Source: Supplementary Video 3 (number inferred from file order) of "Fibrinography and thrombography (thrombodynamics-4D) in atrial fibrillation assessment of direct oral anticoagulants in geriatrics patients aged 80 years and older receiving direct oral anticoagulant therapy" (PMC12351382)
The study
The authors use the Thrombodynamics-4D analyzer to measure fibrin clot formation and thrombin generation in human plasma: normal plasma spiked with rivaroxaban, apixaban or dabigatran, and samples from patients aged 80 or over taking these drugs.

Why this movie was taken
The videos illustrate the assay and its parameters. A thin layer of unstirred, recalcified platelet-poor plasma is held at 37 °C in a cuvette with an insert whose surface carries immobilized tissue factor. There are no cells to follow. Single greyscale panel, probably the dark-field red-light scattering channel (fibrin clot) rather than the AMC fluorescence channel (thrombin activity); this is not labelled. The plasma donor and any drug are not stated. The assay takes images once per minute for 1 hour; the movie has no printed clock or scale bar, so its timing is uncertain.

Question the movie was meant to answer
When and where in the cuvette does the signal change, and how does its pattern develop over time?

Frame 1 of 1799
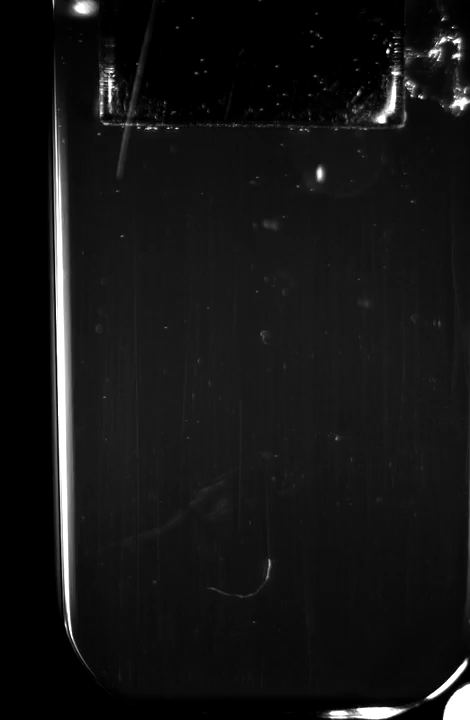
The plasma is still fluid, with its fibrinogen apparently not yet polymerized. It is a thin, unstirred, recalcified layer with platelets largely removed, so clotting must run on soluble factors and residual or added phospholipid surfaces. Tissue factor is fixed on the insert, which stands in for an injured vessel wall. There it binds factor VIIa and activates factors X and IX, and the first Xa makes a little thrombin. Thrombin then activates factors V, VIII and XI, so tenase and prothrombinase can amplify its production away from the surface, while antithrombin and the TFPI and protein C pathways restrain it. Thrombin cleaves fibrinogen into fibrin, whose fibres scatter light strongly.

The experiment separates initiation at the insert (lag) from propagation into the plasma (front speed), and can also reveal spontaneous clots far from tissue factor. Rivaroxaban and apixaban block Xa and dabigatran blocks thrombin, but whether this sample contains a drug is not stated.

If this is the scattering channel, the uniformly dark plasma below the insert indicates no resolvable fibrin layer. The thin bright line on the insert's edge is probably the surface itself, and the scattered specks and curved thread are probably debris, so neither is evidence of clotting.

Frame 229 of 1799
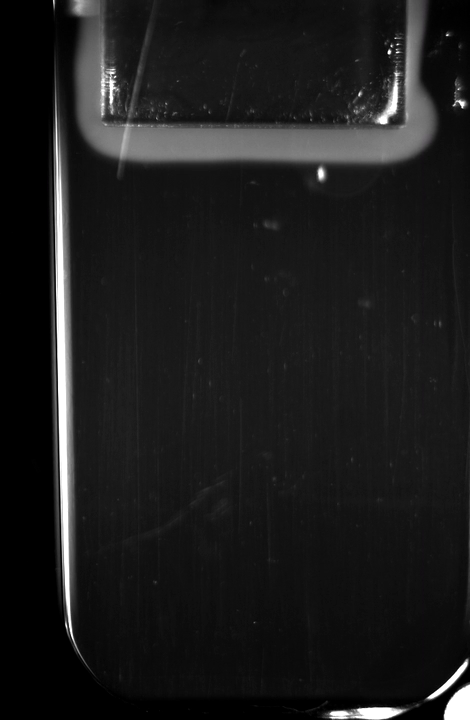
Fibrin has polymerized first at the tissue factor surface and is now spreading into the plasma as a continuous clot. A thin layer was present along the insert within the first few dozen frames, so initiation was brief, and the layer then thickened outward and around the insert's corners and sides. The front advanced fastest early and has since slowed. Near the insert, extrinsic Xa probably feeds thrombin production directly. Farther out, where that Xa is inhibited, growth probably depends on diffusing IXa and on thrombin's own feedback through factors XI, VIII and V.

The clot behind the front scatters almost evenly and ends at a fairly sharp edge. That fits fibrin scattering better than a graded AMC signal, and suggests most local fibrinogen is consumed as the front passes. The distant plasma stays dark, with no spontaneous clots. The thread and many specks have gone, supporting their reading as debris. Slowing alone cannot reveal an anticoagulant, since propagation commonly slows in drug-free plasma too.

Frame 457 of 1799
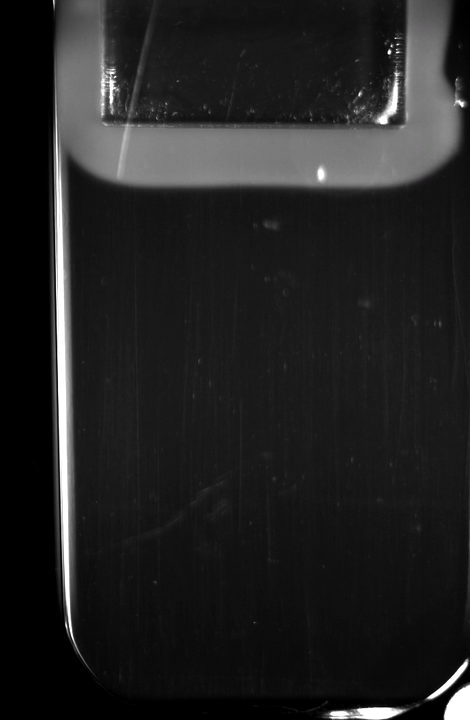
Fibrin growth has settled into propagation: over this interval the front below the insert moves out in nearly equal steps, taking the clot to about one and three-quarter times its previous thickness. Pure spread from a fixed source should keep decelerating. The near-constant pace instead suggests that thrombin is being regenerated at the front, probably through diffusing IXa and feedback activation of factors XI, VIII and V, while antithrombin limits its reach. In this assay, propagation is known to become independent of tissue factor (PMC12758956). Contributions from both processes remain possible, and the rate alone cannot identify a drug.

The clot behind the front keeps its even scatter, brightening by only about 5%, and shows no dissolution. Beside the insert, the clot has reached one cuvette wall, where the plasma available for polymerization runs out, so only the front facing the open plasma is a fair measure of growth rate. The front passes a bright speck without bending or jumping ahead, so the speck apparently neither seeds nor blocks clotting.

The distant plasma is still almost entirely dark, but one faint spot low in the cuvette begins to brighten from about frame 350 and sinks slowly as it does so. It is tiny and far beyond the front, so it may be the first clotting centre started away from the tissue factor surface, on something suspended in the plasma.

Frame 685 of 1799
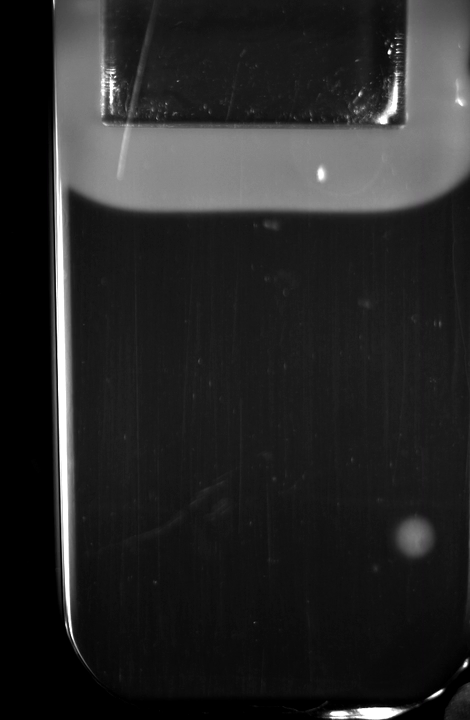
A second, separate clot now grows far from the tissue factor surface, so clotting is no longer confined to the insert's front. The faint spot beyond the front becomes a round patch of fibrin that enlarges steadily, with dark, fluid plasma still separating it from the main clot. It keeps sinking until about frame 540, when its radius is still only about a tenth of the main clot's thickness, and then holds its place while it enlarges. Its seed was therefore probably suspended, and the growing clot may have become anchored to the chamber. A fixed speck nearby stays put as the spot sinks away from it, so that speck is unlikely to be the seed.

Diffusion of activator from the insert would be expected to extend the front, not create an isolated centre. Local initiation is likelier, perhaps on procoagulant vesicles: in other plasmas, isolated centres were traced to such vesicles together with factors XIa and IXa (PMC3909194). Contact activation through XIIa is also possible, although this kind of assay normally includes corn trypsin inhibitor to restrain it (PMC7259734).

Once established, the patch gains radius nearly as fast as the main front advances, suggesting that similar thrombin feedback sustains both. The front keeps a nearly steady pace, with no visible lysis behind it. One spontaneous focus hints at procoagulant plasma but could be an assay artefact, and it does not exclude a drug.

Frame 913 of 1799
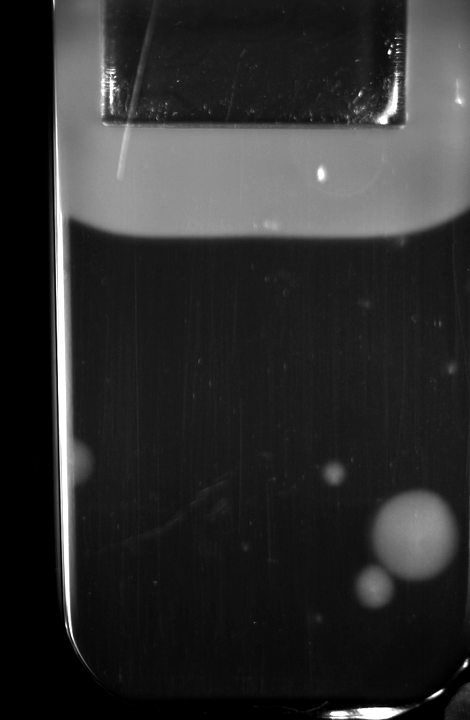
Clotting has become multifocal: new fibrin centres start one after another in plasma the main front has not reached. A faint spot beside the first patch becomes a clot that now almost touches it, another grows against the cuvette's side wall, a third appears nearer the insert, and fainter spots are emerging. Staggered starts suggest that each seed crosses its own local threshold for thrombin feedback.

Two of the young clots drift, mostly toward the cuvette floor, and one stops as it enlarges. Their seeds were therefore probably suspended, such as vesicles or particles carrying tissue factor, phospholipid or contact activators, and a growing clot may anchor when it spans the thin layer. The stationary wall clot could instead reflect contact activation there.

The largest patch still gains radius about as fast as the main front advances, consistent with shared amplification. The front keeps its steady pace and even scatter, without visible lysis. Several foci strengthen the case for spontaneous clotting beyond the single focus noted earlier, but cannot separate procoagulant plasma from contamination.

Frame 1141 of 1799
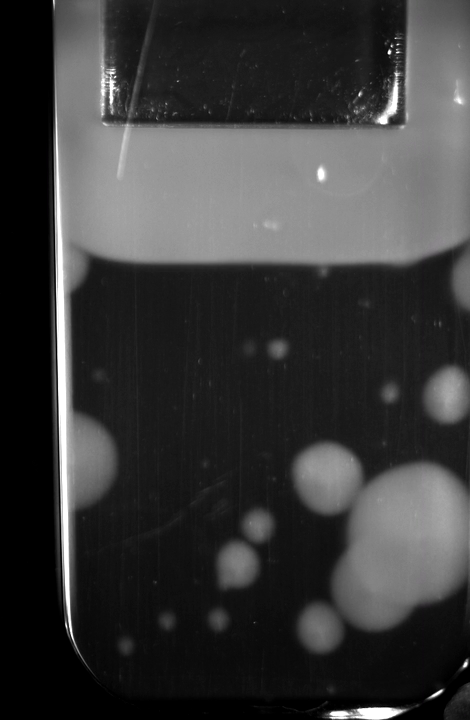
Spontaneous clotting is accelerating: fibrin centres nearly triple in number, from about seven to about twenty, and now dot most of the remaining plasma. New starts are staggered, as if weaker seeds reach the thrombin threshold later, perhaps while XIa and IXa build up. The plasma between them stays dark, so activation is still local rather than a uniform bulk conversion.

The two largest clots first overlap with a brighter lens between them, and the seam then fades. Fully spanning clots would simply abut, because each would have exhausted its fibrinogen. They therefore probably met at different depths and later filled the layer, which fits small clots starting dim and brightening. Young clots still sink slightly toward the floor, and several stop once they have enlarged, supporting suspended seeds that become anchored.

The main front keeps its pace, and the largest clot's free edge advances similarly. However, the front has begun absorbing wall clots at its ends. A small focus that had been brightening just ahead of one end is overtaken and leaves a slight corner, and another, below the central stretch, has brightened steadily and is now almost touched by the front. Both brightened before the front reached them, so they were separate clotting centres rather than passive specks. From here on, only stretches of front away from such foci cleanly report tissue factor-driven growth.

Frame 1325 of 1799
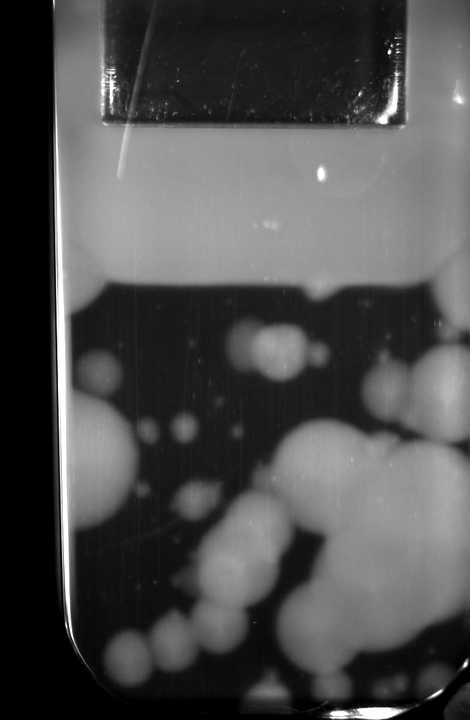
Spontaneous clotting is now taking over the plasma: separate fibrin centres fuse into a large mass and chains, while new ones appear, several along the cuvette floor. Young foci, old patches and the tissue factor front all extend by similar distances, so expansion probably depends on the same self-sustaining thrombin feedback and fibrinogen supply. Coverage nearly doubles through more centres and more growing edge, without marked acceleration of individual clots. The gaps stay dark, arguing against bulk conversion.

Three clots low in the cuvette sink early, then stop as they enlarge, supporting suspended seeds that become anchored. One clot nearer the front widens yet stays much dimmer than its overlapping neighbour, so dimness is not simply youth; its fibrin is probably thinner in depth or less dense.

The focus that had been brightening just ahead of the front's central stretch is overtaken early in this interval, and its own clot now leads the front as a broad bump. Local seeding therefore adds to tissue factor-driven growth there, and only the smooth stretches beside the bump still follow the insert alone. No lysis is visible.

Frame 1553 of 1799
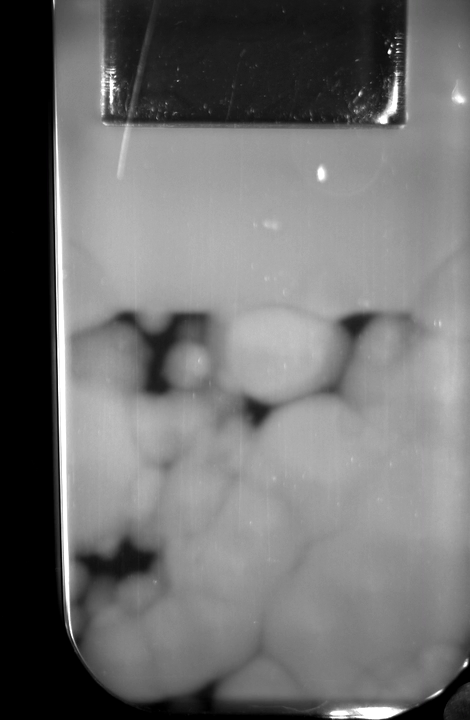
Clotting is nearing completion: the spontaneous fibrin centres have joined one another, the wall clots and the tissue factor front, leaving only small pockets of fluid plasma. Coverage jumps because many edges close gaps at once, while the exposed front keeps roughly its former pace. Even pockets hemmed in by clot stay dark or gain discrete new foci before fusion, so thrombin probably remains short-ranged, held back by antithrombin and binding to fibrin.

Some small foci sink and then stop, but one nearby holds its place from the start; probably it was already attached to a cuvette face.

Many clots now abut along dark seams, suggesting incompletely filled or fibrin-poor boundaries. The overlapping clots just below the front remain brighter than their surroundings, perhaps through locally denser or thicker fibres. From their contact with the front onward, its advance no longer measures tissue factor-driven growth across the whole centre. No lysis is visible.

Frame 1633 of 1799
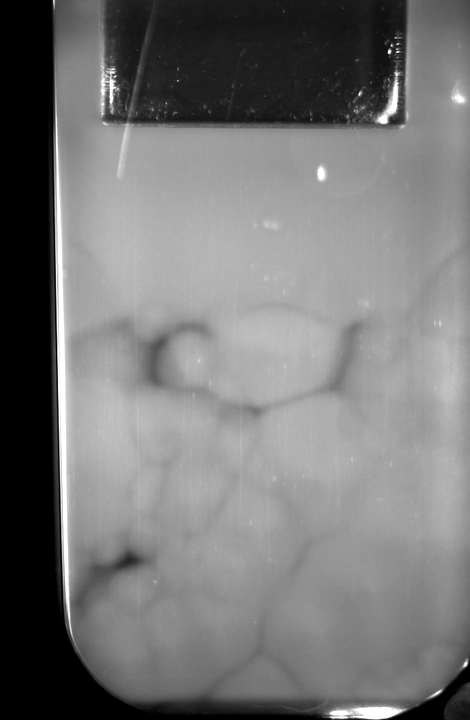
Fibrin has now filled nearly all the plasma, so growth is ending for lack of fluid fibrinogen rather than through any visible inhibition. The pockets between the tissue factor front and the spontaneous clots first narrow as their edges close in, then their dark interiors turn grey across their width. Thrombin diffusing from both sides probably overlaps in such narrow gaps, although clots growing at other depths would look similar. This fits short-ranged thrombin and needs no bulk activation. The pocket near the side wall, low in the cuvette, closes more slowly and still holds a dark remnant.

Several seams lighten but persist, so the dark boundaries in the last note were partly unfinished polymerization. What remains, including the crescent around the small clot below the front, may be thinner or sparser fibrin. Meeting lines hold their positions without retraction, as expected with few platelets to contract the clot, and no lysis is visible.

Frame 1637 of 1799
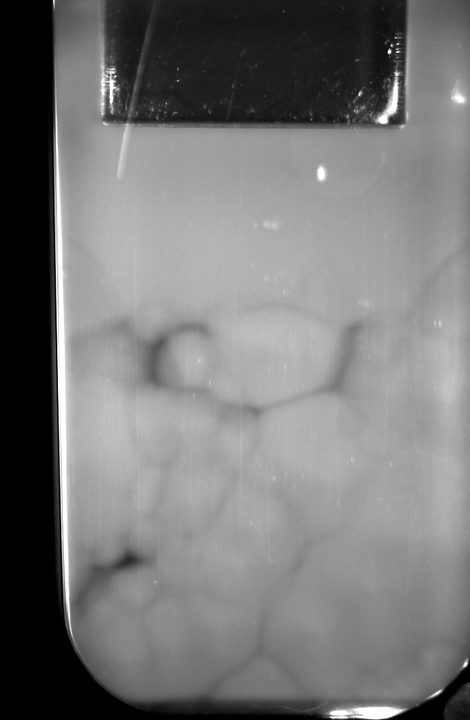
The last pockets are still filling, but too little changes over these four frames to see by eye. The dark remnant near the side wall and the crescent around the small clot each lighten by roughly 4% of their remaining contrast, while the settled clot around them stays constant. This continues the same slow, steady rise as in the frames just before, so fibrinogen there is probably still being converted. The seams, crescent and remnant keep their places and shapes.

If the movie spans the one-hour assay evenly, the interval covers only a few seconds, less than one stated imaging interval. The gradual rise argues against a sudden bulk conversion of the last fluid plasma. The wall remnant is still the darkest area, so it probably holds the least fibrin, whereas the paler seams could be either sparse finished fibrin or slowly maturing fibres. No retraction or lysis is visible, but so brief a window is a weak test of either.

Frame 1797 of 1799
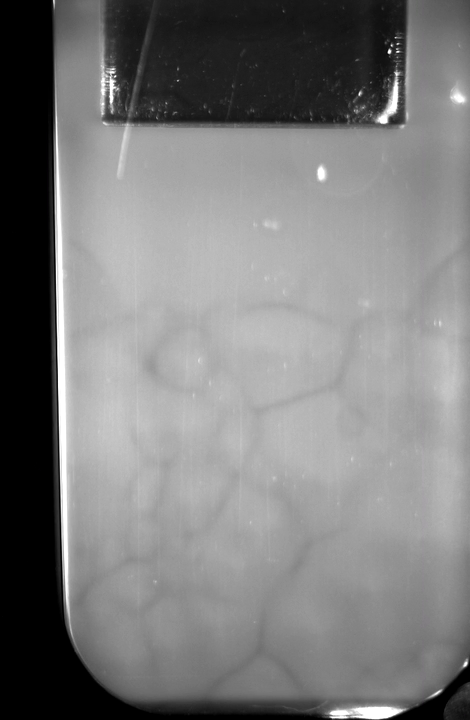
Polymerization finishes in the last fluid pockets and then nearly stops, leaving one continuous fibrin gel. The dark remnant near the side wall fills first, fading to a thin seam by about halfway through the interval. The crescent around the small clot lightens more gradually and remains slightly dark. Both therefore still contained convertible fibrinogen, so the earlier suggestion that the crescent was simply sparse fibrin was at most partly right. Slowing as the pockets fill fits exhaustion of fibrinogen.

Several narrow seams outlast this filling. They probably mark fibrin-poor junctions, perhaps because converging clots drew fibrinogen from the same gap, although different fibre thickness or alignment could also reduce scatter. Their fixed network records where clots met: at similar growth rates, simultaneous starters meet along straight lines, while boundaries curve around later ones, as around the small clot.

No lysis or retraction is visible. Complete filling shows that any drug present did not prevent clotting, but does not reveal whether one was there.

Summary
Plasma clots here in two modes. Immobilized tissue factor starts the first: it should bind VIIa and generate Xa and thrombin, which converts fibrinogen into light-scattering fibrin. Times below assume the movie spans the one-hour assay evenly (about 2 s per frame), which is unconfirmed. Fibrin lined the insert within the first few dozen frames (1–2 min). The clot advanced quickly, slowed by frame 229 (about 8 min), then kept a nearly steady pace, quickening by only about a tenth by frame 1325. IXa and thrombin feedback through XI, VIII and V probably sustained it.

From about frame 350 (about 12 min) a faint, sinking spot brightened far from the insert, and by frame 685 (about 23 min) it was a round, isolated clot. Further centres started at staggered times, about twenty by frame 1141 (about 38 min), and fused by frames 1325–1553 (about 44–52 min). The larger clots' edges moved about as fast as the front. At frame 1633 (about 54 min) only small pockets remained; by frame 1797 these had filled, leaving one gel crossed by faint seams. Growth apparently ended as fibrinogen ran out. The earliest clot brightened by about a third after it formed; no lysis or retraction was visible.

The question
The movie answers where and in what order clearly, but when only partly, because it has no clock. Fibrin scatter rises first along the insert and spreads as a sharp, continuous front (frames 229 and 457). It also rises at isolated spontaneous centres, first as a single spot near one side wall low in the cuvette (faint by frame 457, a clear clot by 685), then across the remaining plasma (frames 913 and 1141). Merging fills the field (frames 1325–1633), and the last pockets close by frame 1797. The central front cleanly reports tissue factor-driven growth only until about frame 1141, before a separate focus distorts it. Even, sharp-edged, persistent signal favours scattering over AMC, but thrombin itself is not seen, and any drug remains unidentified. The two companion movies show the same two modes. If their frames are equally spaced, this plasma has the slowest front and fills last.

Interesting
1. Spontaneous centres start at different times yet the larger ones grow about as fast as the front. Seeds may differ in strength while sharing one thrombin feedback loop. The pattern is clear; its cause is uncertain. In other work, vesicles with XIa and IXa explained most such centres (PMC3909194), and among added vesicles only those from red cells gave clots that kept pace with the front (PMC7259734). Test high-speed centrifuged plasma, corn trypsin inhibitor beyond the amount these kits normally contain, inactive VIIa or anti-XIa antibodies, and repeat cuvettes to exclude contamination.

2. Some young clots, including the first, sink, then stop as they enlarge, while others stay put. Suspended seeds may anchor when fibrin spans the layer, whereas fixed ones may sit on a cuvette face. Confidence is moderate, since depth is not resolved and other specks circulate slowly, so flow may move seeds as well as gravity. Test by confocal imaging of labelled fibrinogen, labelled vesicles or particles, and a changed cuvette orientation.

3. Seams outlast filling where clots met. Converging edges may have competed for fibrinogen, or fibres there may differ in thickness or alignment. The seams are certain; their structure is a guess. Test with labelled fibrinogen, electron microscopy and added fibrinogen, then ask whether tPA lyses seams first.

